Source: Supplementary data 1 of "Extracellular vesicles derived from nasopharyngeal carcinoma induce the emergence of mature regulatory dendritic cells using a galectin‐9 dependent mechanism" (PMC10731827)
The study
The authors expose human monocyte-derived dendritic cells (DCs) to small extracellular vesicles from the nasopharyngeal carcinoma xenograft C15 (C15SEVs), and test what this does to their phenotype, function and migration.

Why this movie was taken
It belongs to a chemotaxis assay comparing mature DCs (mDC, DiO dye), tolerogenic DCs (tDC, DiD) and DCs cultured with C15SEVs then matured (C15SEV-DC, DiI). The file has no cell label; the orange display suggests DiI, so probably C15SEV-DC, but this is unsure. Cells sit in collagen I in the channel of a µ-Slide chemotaxis chamber. C15SEVs (5 µg/mL) were added only to the right-hand chamber, so the gradient should fall from right to left. Single panel, with a small overview inset; 10x objective, one image per 5 min. Lines are Imaris tracks coloured by time (violet early, red late); immobile cells were excluded from the analysis. Clock 0 to 5:57:10 (h:min:s); scale bar 300 µm.

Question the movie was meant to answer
Do these cells move in a C15SEV gradient, and if so, how far and is there any preferred direction?

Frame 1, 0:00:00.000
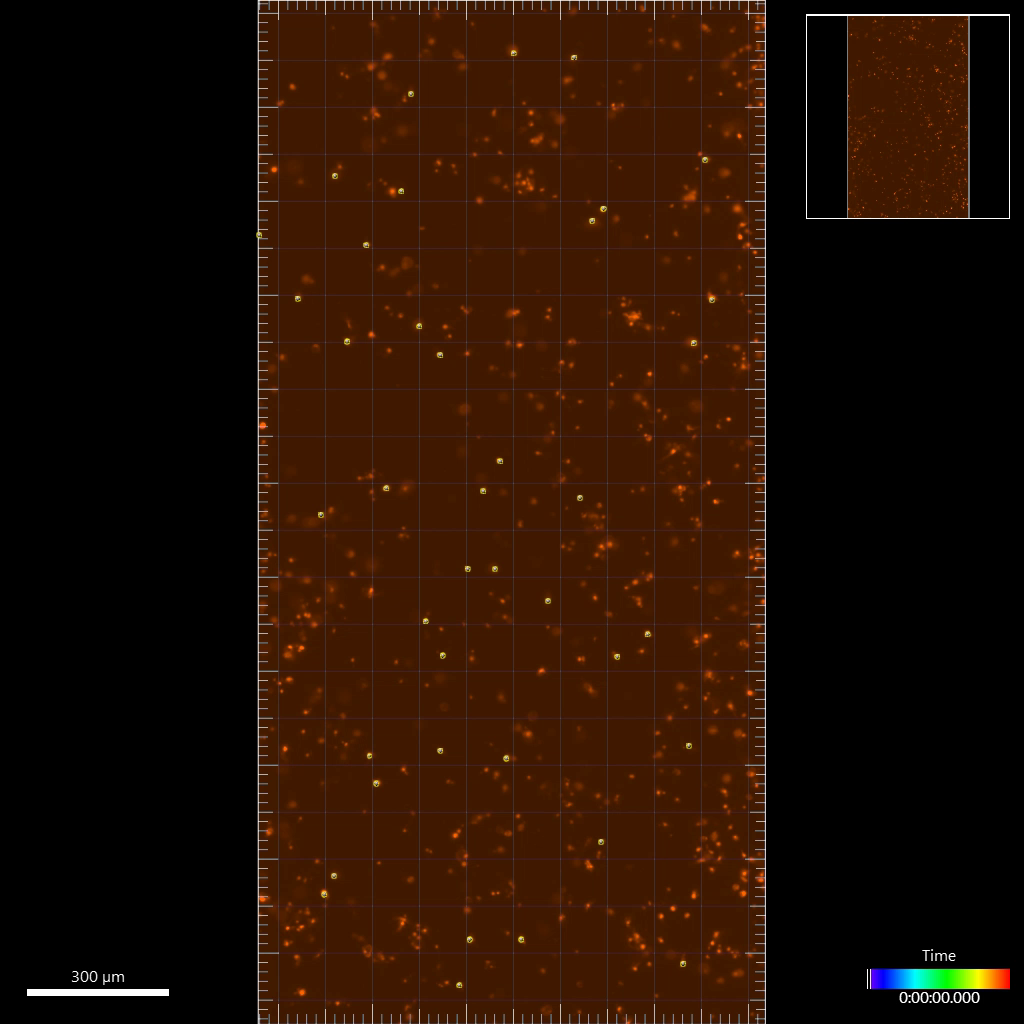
Dendritic cells, probably the C15SEV-conditioned and then matured ones, are suspended in a collagen I gel that stands in for tissue matrix. In such gels DCs usually crawl in an amoeboid way: actin polymerisation pushes the front through the pores, myosin II contraction brings the nucleus and rear along, and integrin adhesion is largely dispensable. Chemoattractant receptors bias this machinery; in mature DCs, CCR7 steers cells toward CCL19 and CCL21 and so to lymph nodes. The experiment asks whether tumour vesicles, supplied from the right-hand chamber, also make DCs move or steer them.

At time zero the cells lie scattered across the roughly 1 mm channel, singly and in small clusters, with more toward the right border and lower left, so the starting distribution is already uneven and later crowding there need not mean attraction. Sharp and blurred cells together indicate that they occupy different depths of gel. The lipophilic dye marks membranes, not activation. About forty cells carry tracking markers, a selected minority, and none has a path yet, so motility is unknown. The gradient is invisible, and vesicles near 100 nm diffuse slowly, so it is probably still forming and may stay steepest near the source.

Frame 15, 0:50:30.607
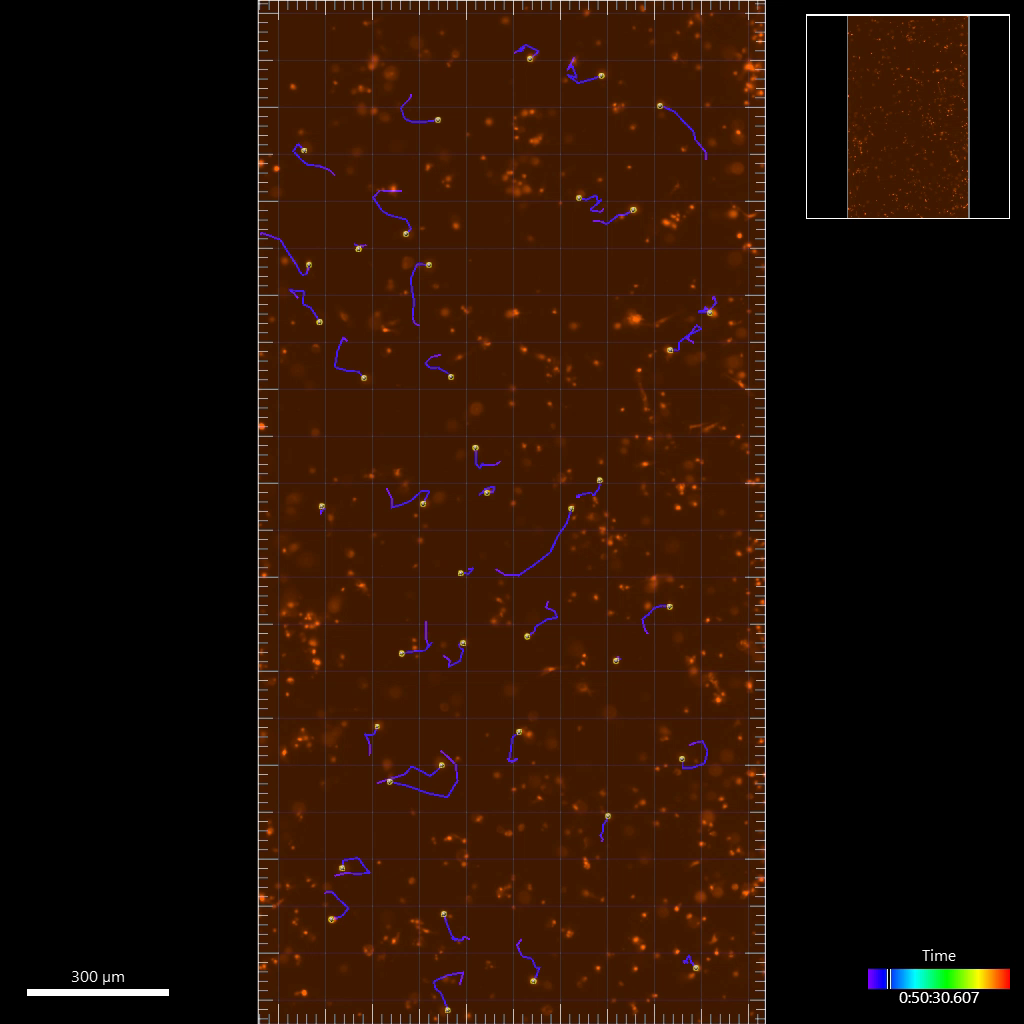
The dendritic cells are actively crawling within the first hour, so the gel is permissive and their protrusion-and-contraction machinery is working. The fastest, near mid-channel, covers roughly 240 µm in 50 minutes, nearly 5 µm/min, a pace usual for amoeboid DCs in collagen. Smooth arcs suggest that a front persists for many minutes; hooks and sharp corners suggest that it collapses and re-forms elsewhere, or that a fibre deflects the cell. One cell in the lower half travels about as far but turns back on itself, so it ends only about half as far from its start. A few tracked cells hardly move, and others pause before setting off.

More tracked cells finish slightly nearer the vesicle source than farther from it, but many go the other way or along the channel and the mean shift is small, so this is not yet chemotaxis. Tracks in every direction argue against bulk drift. Motility may be intrinsic to these cells, or stimulated by vesicles without being steered. Unmarked cells probably move too: only about a fifth of the bright ones still have a cell at the same spot, and their clusters rearrange, although cells leaving focus add to that turnover. The minority that stays put is untracked, so the tracks somewhat overstate population motility.

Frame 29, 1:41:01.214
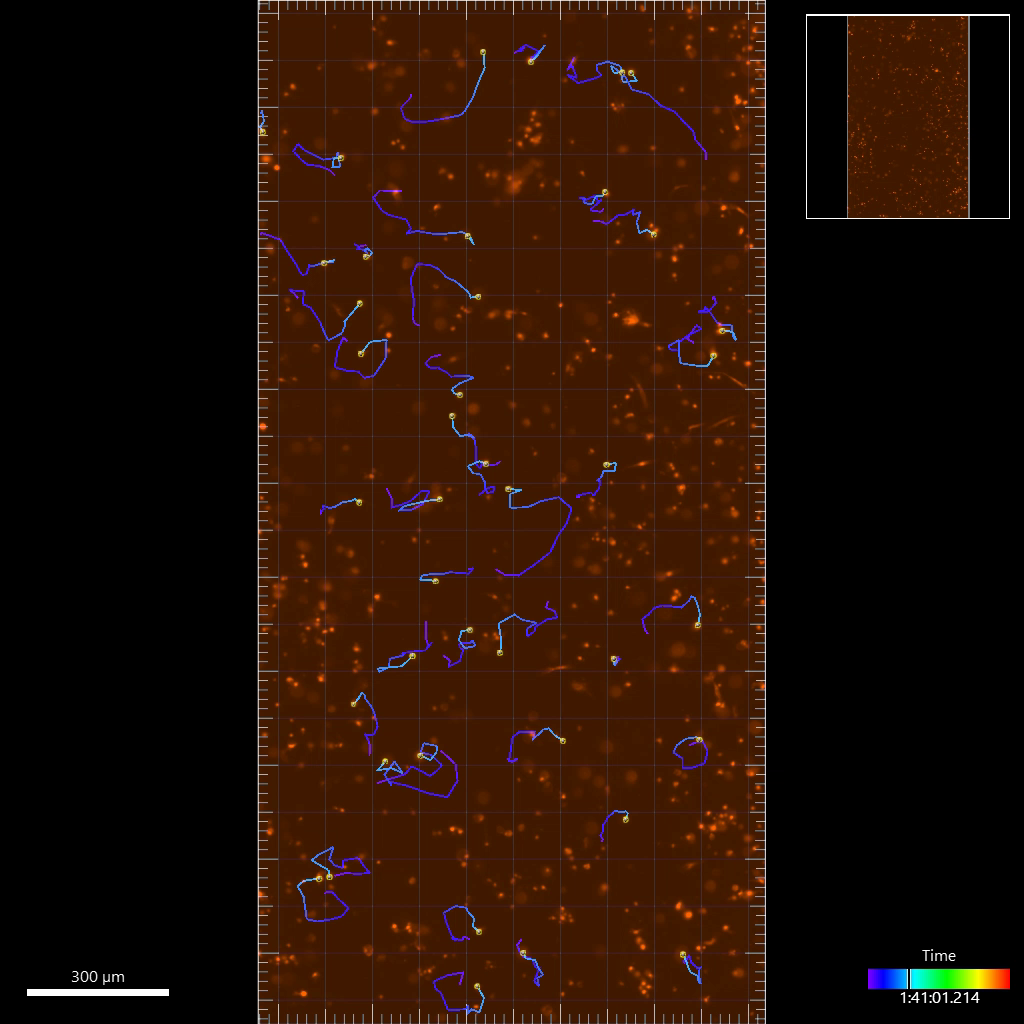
The dendritic cells keep crawling, but most renew their polarity before it carries them far, so paths grow faster than net displacement. The quickest cell of the first hour turned sharply away from the vesicle source and then dwelled; another almost closed a loop, and others zigzag in place. Probably the actin-rich front repeatedly collapses and re-forms elsewhere, as in a search, although collagen pores could also deflect it. A nearly still cell in the left half set off after about an hour and covered roughly 80 µm, so pausing can be a temporary state; another tracked cell remains almost stationary.

More tracked cells now step toward the source than away, by about 24 to 14, with a mean shift near 20 µm, clearest in the upper half. A developing gradient could bias turning this weakly. So could cell selection, since many tracked cells began near the far side. Several cells still move away, and stationary neighbours argue against gel drift, so chemotaxis remains possible but unproven.

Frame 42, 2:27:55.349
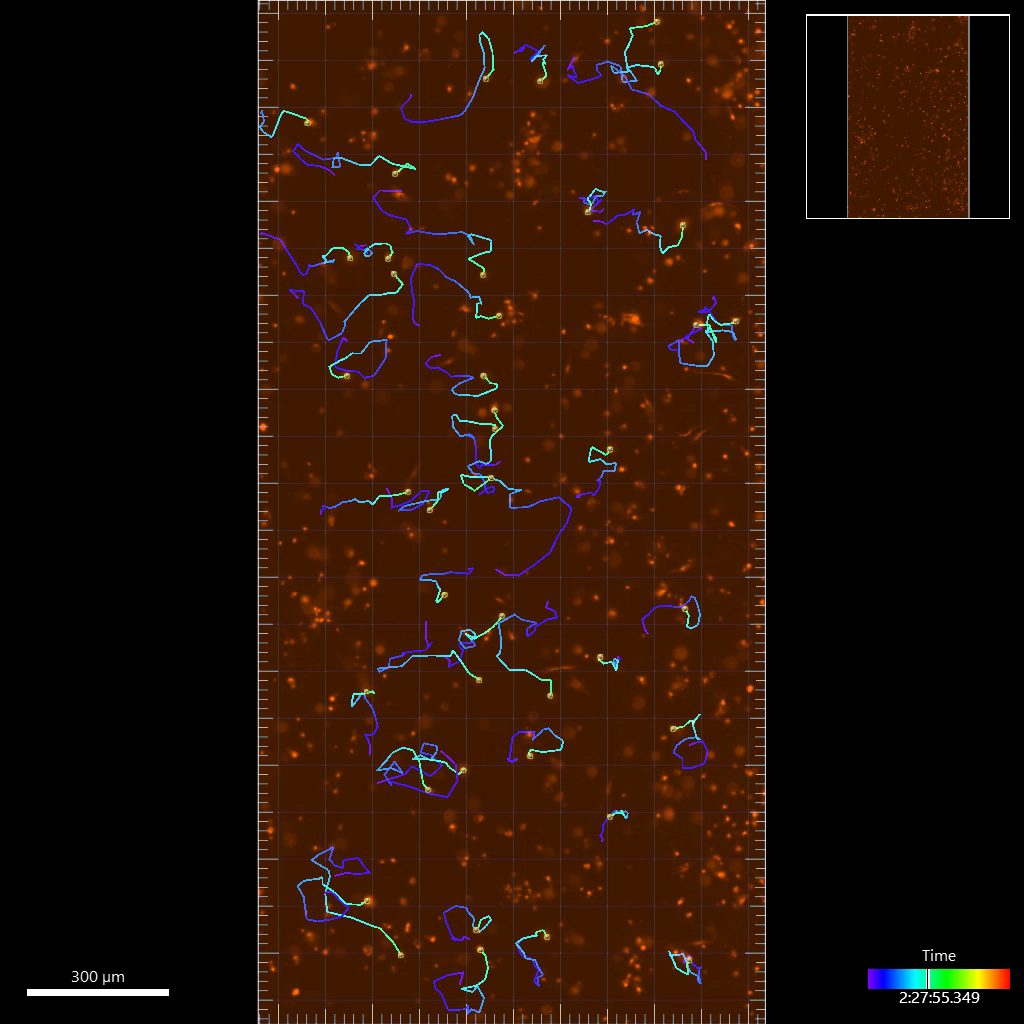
The dendritic cells are now drifting more clearly toward the vesicle source. About 28 tracked cells step toward it and 12 away, with a mean shift near 35 µm. The bias has spread to the lower half, where one cell runs about 200 µm diagonally, partly along the channel. It is uneven, though: most cells in the half far from the source move toward it, while those nearer it reverse, loop or go both ways. Cells still turn sharply, so any cue seems to bias re-polarisation rather than hold the front in place.

This pattern is not what slow vesicle diffusion predicts, since far cells should sense the vesicles last. Faster-diffusing soluble factors, or chemokines from the denser cells on the source side, could reach them; near cells might be saturated. A simpler reading is inward spreading: cells near the far border can mainly be followed if they head inward, and in a companion recording of this study, probably of mature DCs, far-border cells advance inward too while source-side ones tend the opposite way. Opposing movements still argue against gel drift. The almost stationary cell has crept roughly 30 µm away from the source, so it too can move.

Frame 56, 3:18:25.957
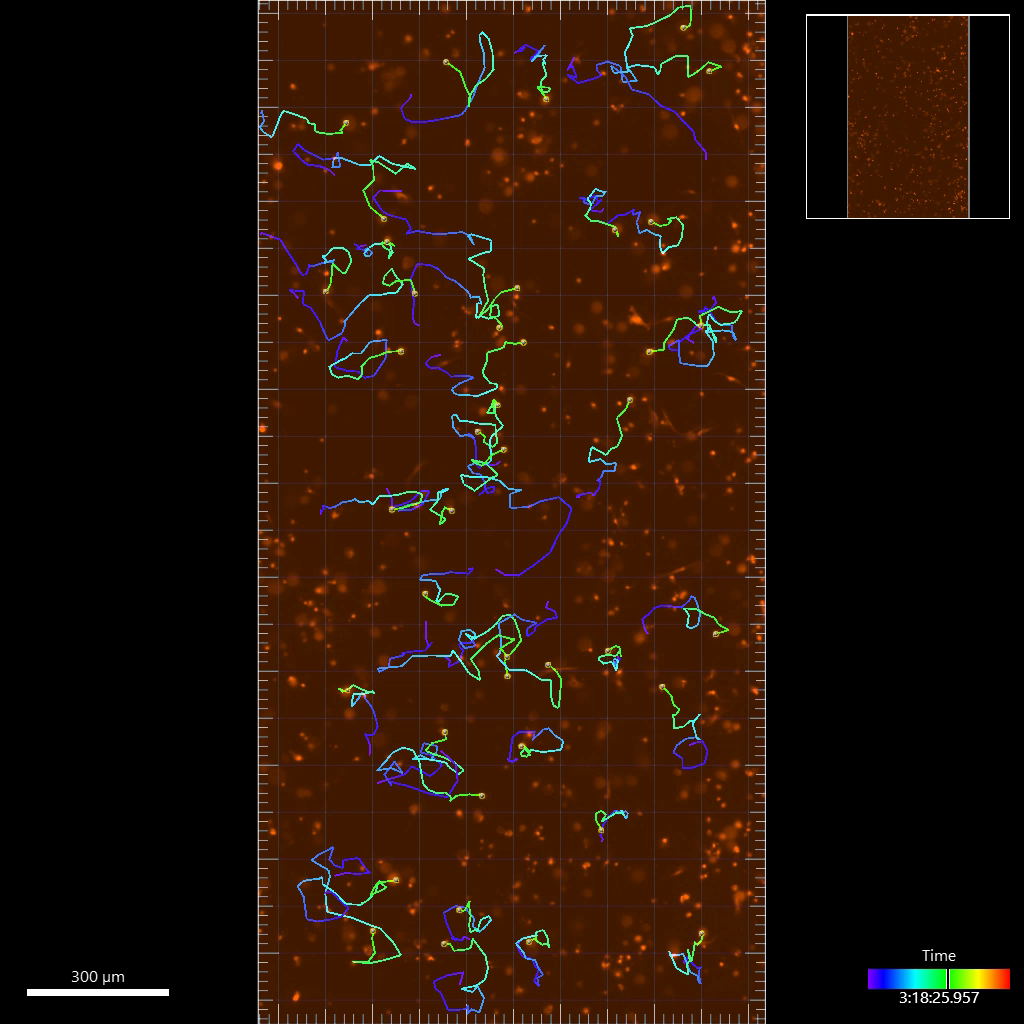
The dendritic cells remain motile, but their drift toward the vesicle source has largely lapsed. Tracked cells now split almost evenly, about half stepping toward the source and half away, and the mean shift falls to roughly 5 to 10 µm, which is within chance for some forty cells whose individual steps scatter by about 60 µm. The lower half has lost its bias altogether.

Contractility and protrusion are clearly intact: one cell in the lower half runs over 100 µm toward the source, while one near the source heads away from it by roughly as much. Others make hairpin turns, and several that had reached mid-channel now shuffle along it. What has weakened is the common heading. A soluble cue may have flattened, or its receptors may have desensitised. Alternatively there was no cue: cells that began near the far border could mainly advance inward, and once they are in mid-channel both directions are open to them. The earlier drift, about four times its statistical uncertainty, was too large for chance alone, but sustained chemotaxis is not supported so far.

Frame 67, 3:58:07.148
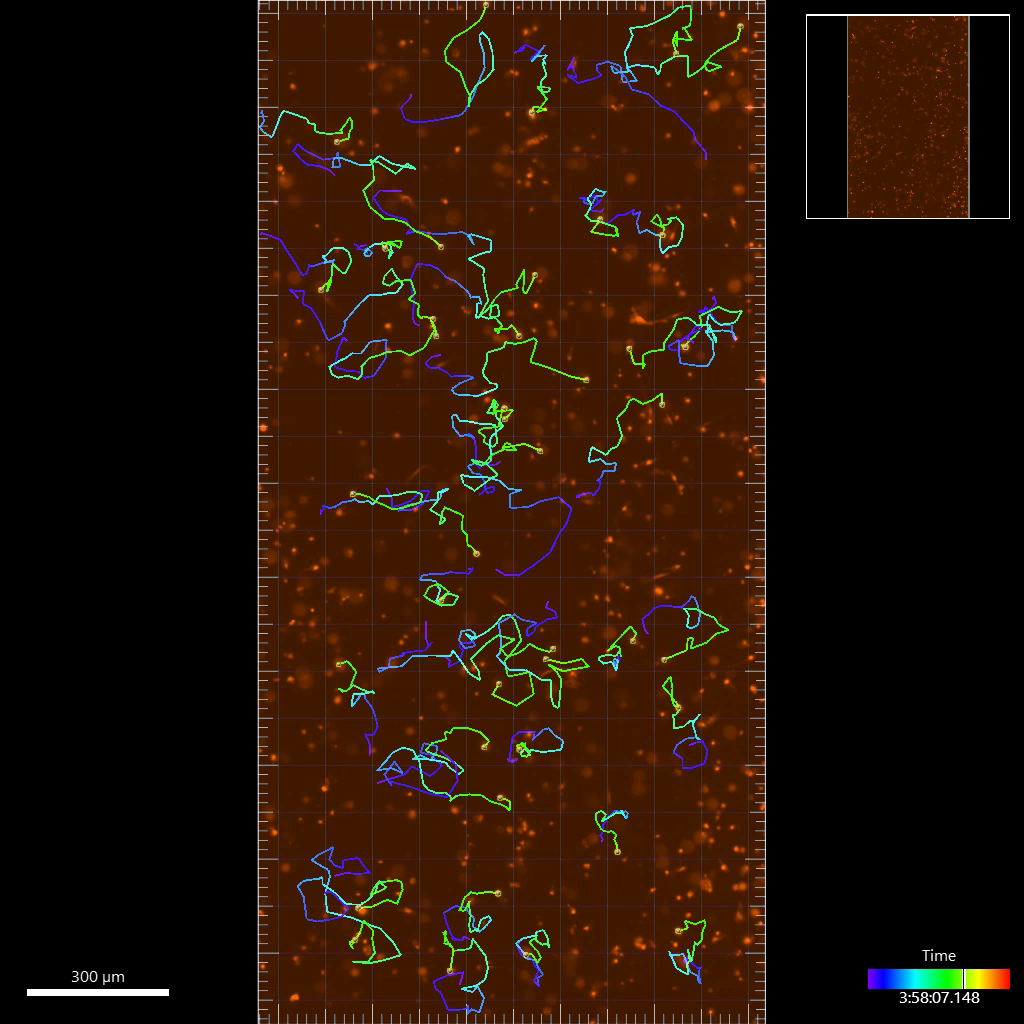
The dendritic cells keep crawling, and a modest drift toward the vesicle source returns, now concentrated in mid-channel. About 23 tracked cells step toward the source and 18 away, with a mean shift near 20 µm, only about twice its statistical uncertainty. Several cells that had been shuffling in mid-channel set off toward the source, one ending about 150 µm away after 40 minutes. Cells nearer the source show no net bias, and one there withdraws by more than 100 µm; many of those farthest from it step slightly away. A weak or patchy cue could produce this, but so could random walks whose average fluctuates, since I picked out the mid-channel group afterwards. Polarity remains short-lived: one lower-half cell runs toward the source, then makes a hairpin turn back, while others circle or barely move.

One bright unmarked cell in the upper half, toward the source side, behaves quite differently. Its branched body has stayed in place from the start, while a thin process, probably its own and shortened or out of focus between about 1:41 and 2:10, now reaches roughly 100 µm toward the source. Such a shape suggests an anchored, probing cell rather than an amoeboid crawler, so the population is probably mixed. Sustained motility of the tracked cells is clear; chemotaxis remains unproven.

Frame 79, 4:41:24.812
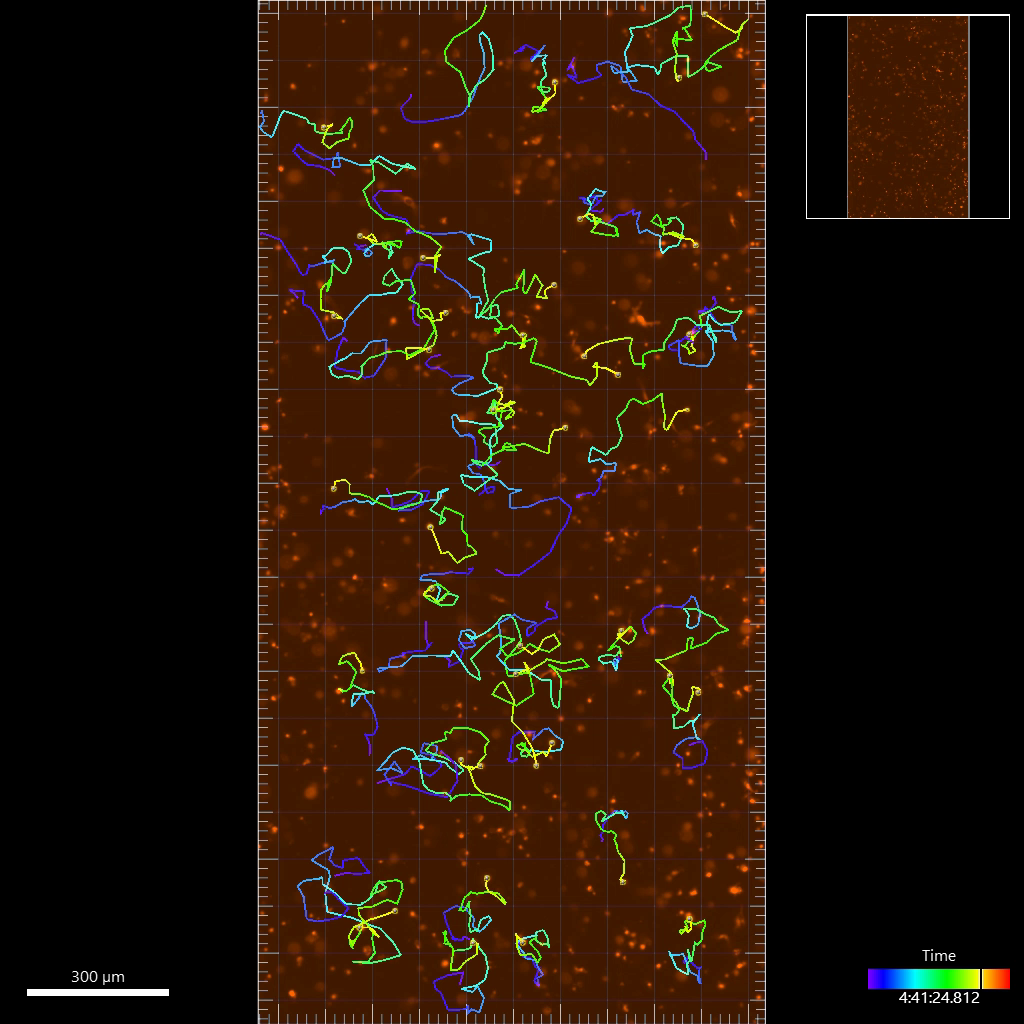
The dendritic cells remain motile, but the drift toward the vesicle source has vanished again. Tracked cells split about evenly between toward and away, and their mean step along the gradient is near zero. Several mid-channel cells in the upper half continue toward the source, whereas most in the lower half turn back, one by about 100 µm. The return of drift I noted last time therefore now looks more like a fluctuation than recovered steering.

Two neighbours in the upper half are telling: one continues roughly 65 µm toward the source while the other runs about 95 µm away, ending only about 80 µm apart. If they sense a similar cue, their internal polarity is overriding it, or they differ in receptors or local pore structure.

The motor machinery has not tired. One lower-half cell crawls nearly 190 µm, mostly along the channel, at about 4 µm/min, close to the fastest first-hour pace. Such runs beside cells shuffling in place suggest persistent random migration, with any bias weak or intermittent.

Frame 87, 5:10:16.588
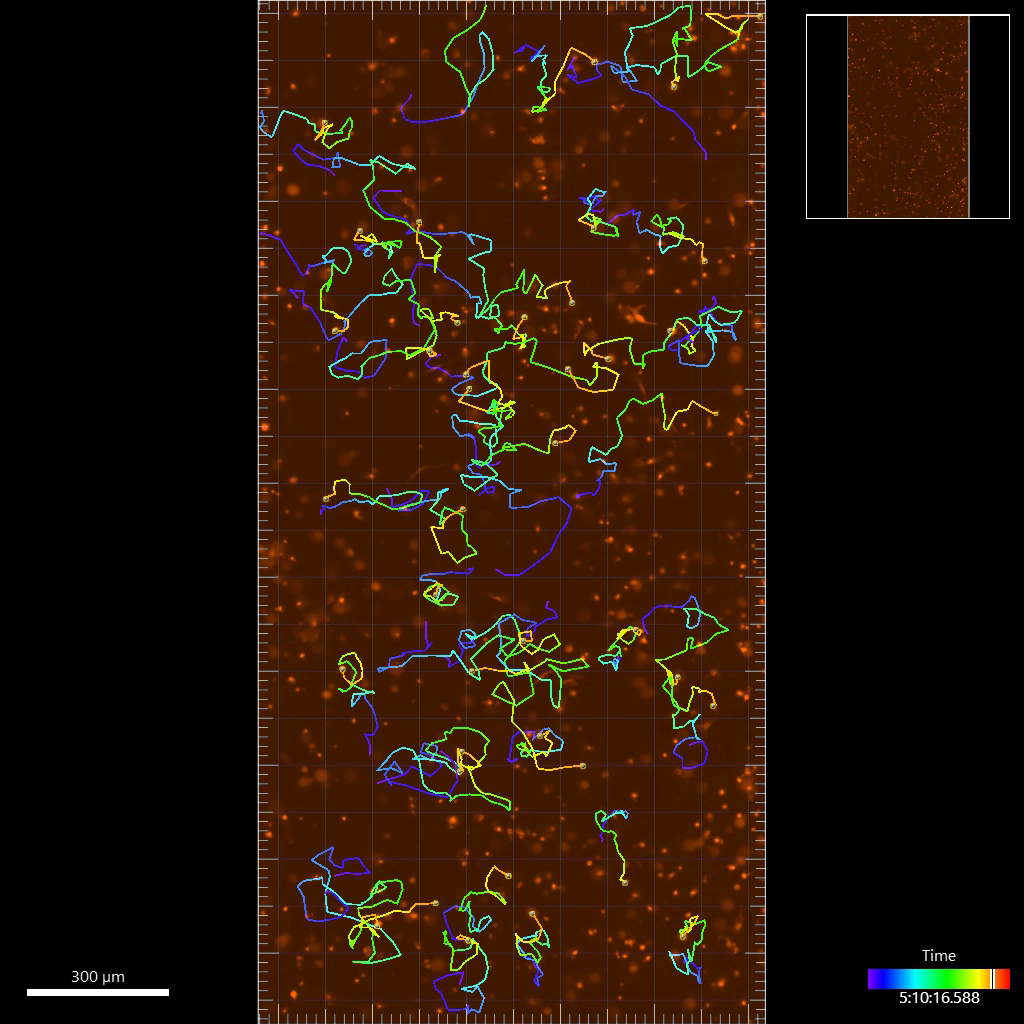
The dendritic cells still crawl without a reliable heading. Somewhat more tracked cells step toward the vesicle source than away, but the mean shift is only about 5 to 10 µm, within chance given their scatter. The strongest runs oppose one another: in the upper half, the track of a cell that had been withdrawing reverses and covers about 120 µm to the source-side border, while a lower-half mid-channel cell runs over 90 µm away. Nearly half of the first run falls in a single 7-minute step, about 8 µm/min, that lands on the edge of the field, so it may be a mis-linked cell rather than a sprint.

The two neighbours I compared last time appear to swap directions, one curling back by about 100 µm and the other turning toward the source. Lasting differences in receptor sensitivity are therefore a poorer explanation than short-lived polarity, with the actin front probably collapsing and re-forming elsewhere. The cell that had run along the channel turns sharply toward the source for about 100 µm, whereas others nearly stop. Motility persists beyond five hours, but steering remains undemonstrated.

